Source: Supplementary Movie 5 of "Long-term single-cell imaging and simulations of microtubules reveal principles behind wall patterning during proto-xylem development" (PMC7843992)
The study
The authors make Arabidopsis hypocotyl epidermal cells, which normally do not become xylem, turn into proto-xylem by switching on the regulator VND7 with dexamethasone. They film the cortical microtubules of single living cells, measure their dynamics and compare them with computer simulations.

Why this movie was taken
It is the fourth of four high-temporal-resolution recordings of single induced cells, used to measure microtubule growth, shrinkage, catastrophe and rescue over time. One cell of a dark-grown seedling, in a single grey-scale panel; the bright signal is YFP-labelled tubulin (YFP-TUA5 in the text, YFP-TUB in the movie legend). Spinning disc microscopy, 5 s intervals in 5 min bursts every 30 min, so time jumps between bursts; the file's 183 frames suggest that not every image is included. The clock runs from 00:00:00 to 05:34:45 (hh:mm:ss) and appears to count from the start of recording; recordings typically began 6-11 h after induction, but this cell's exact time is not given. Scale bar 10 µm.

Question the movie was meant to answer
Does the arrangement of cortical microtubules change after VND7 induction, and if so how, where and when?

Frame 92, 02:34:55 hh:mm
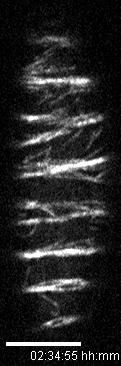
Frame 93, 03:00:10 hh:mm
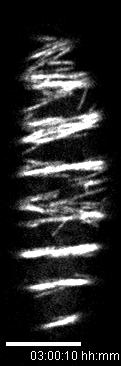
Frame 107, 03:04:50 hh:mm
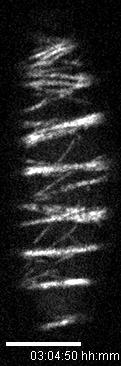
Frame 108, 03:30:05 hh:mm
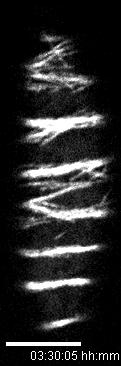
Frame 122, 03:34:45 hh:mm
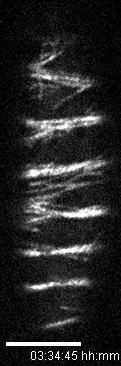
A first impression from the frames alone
A near-synchronous episode of similarly tilted microtubules enters several gaps, including aligned segments on both sides of a band. Frames: between about 03:02 and 03:05 thin strands appear in at least three or four gaps. Many lean the same way, and segments above and below the mid-cell band line up as if one path crossed it. By 03:30:05 most are gone. They became visible while overall signal was falling. Inference: this could be chance, one or two long microtubules passing through bands, a cell-wide dip in gap catastrophe, or a response to illumination. Established: blue light can trigger katanin-dependent reorientation in dark-grown hypocotyl cells. A path that enters and leaves a band would argue that destabilization acts on residence in gaps, not at a barrier.

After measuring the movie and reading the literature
Gap microtubule upsurge, already plotted for this cell
About three hours into filming, several microtubules do grow into the gaps between bands within a few minutes, but they start separately and grow in opposite directions, their shared tilt is present in neighbouring bursts too, and the paper's own graph for this one cell already shows gap microtubules calculated to be unusually long-lived at that time.

When a hypocotyl cell is turned into proto-xylem, its microtubules gather into bands and the gaps between them empty. The first reader noticed that, three hours into this recording, thin microtubules entered several gaps together, leaning the same way, with pieces that seemed to continue across a band.

What could not be tested comes first. Catastrophes were not counted, there is no plus-end marker, and only every fourth image is in the file. Cause therefore stays open.

The strands are real: in 4 of 5 gaps measured, in one burst of one cell, with tips that extend. Corrected for bleaching and noise, gap cover roughly trebles within the burst; uncorrected, the curve is V-shaped.

What made it look special fares worse. The burst half an hour earlier rises at least as much, so 2 of 8 bursts do. Mean cover does not peak here. Synchrony between gaps is p=0.10. The lean is standing: about 80-90% of steep gap signal leans the same way in this and neighbouring bursts, and in two of three sister cells.

The 'path through a band' fails for the clearest pair. The upper piece was present from the start of the burst; the lower piece arose later from the band beneath and grew up towards it; then the upper piece shrank back while the lower remained. A second pair does not line up. Other strands grew up or down from different bands. By inference this matches the paper's account of branching from band edges and of microtubules from opposing bands meeting. The residence-over-barrier argument gains no support.

Light is unlikely: cover rises in 2 of 8 bursts and is flat or falls in 6, though no dark control exists. A drop in gap instability fits best, at about 60%. The authors plotted it for this very cell: in Supplementary Fig. 7 calculated gap lifetime peaks at 3.0 h, about equal to the bands, then falls. Their legend discusses only the earlier peak. But these values come from the same images, part of the convergence is a fall in band lifetime, and cover at 2 h was similar with half the lifetime. Chance remains about 30%.

It does not generalise: of the paper's four cells, one returns to equal stability after separation, one does so partly, two do not.

So the observation is partly right, and the useful part of the interpretation is already in print as a plotted, undiscussed point for one cell.

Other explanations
1. Chance coincidence of a few strands with no relevant change in gap dynamics: about 30%. For: p=0.10 for synchrony, no peak in mean cover, rise in only 2 of 8 bursts. Against: two successive bursts rise and the lifetime plot peaks at 3 h.
2. One long microtubule passing through bands: about 5% for the 2 segment pairs examined. For: alignment of the arc with A at frames 100-103. Against: arc earlier, A grows from the other band, arc later shrinks alone. Joining and then severing is not excluded.
3. Response to imaging light: about 5%. For: YFP excited at 491 nm; blue light reorients such arrays (established). Against: cover rises in 2 of 8 bursts here and is flat or falling in 6; no consistent rise in Movies 2-4. No dark control exists.
4. Bleaching, scaling or focus as sole cause: under 5%. For: brightness factor ~1.4-1.7 within every burst, early saturation. Against: tips extend, and the rise survives bleach and noise matching.
Barrier versus residence cannot be decided here, as no traversing microtubule was shown.

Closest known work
PMC7843992 (source, opened): nearest known. Same cell; plots the 3 h convergence of gap and band stability and describes branching into gaps and opposing-band encounters. Left as new: only the frame-level description of which strands grew from where in this burst, and the remark that the plotted 3 h point is undiscussed. 
PMC11811878 (opened, passages only): simulations of protoxylem banding; flexible microtubules may curve out of a band or return to one. A model; no cell-wide episode in the passages read. 
PMC10095967 and PMC10756542 (abstracts only, not opened): light-induced, katanin-dependent reorientation in dark-grown hypocotyl cells; a sustained switch to longitudinal, not brief oblique strands in gaps.

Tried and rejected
Path profiles as a test of band crossing: crossing rejected for arc/A. First gap-cover measure without bleach correction gave a different trend from the noise-matched versions; both reported. Circular-shift synchrony test is weak with 5 gaps and is inflated by slow trends. The line detector picks up band fringes, so absolute cover and lean fractions are approximate; positive control: gap 4 rises from 0 to 64 at frame 97, when strands are first seen there by eye. Not run: injected synthetic strands, complete manual tracking of all strands, modelling of focus at the flanks. Generalising to other cells was checked in Supplementary Figs. 4-6 and 9 and largely failed.

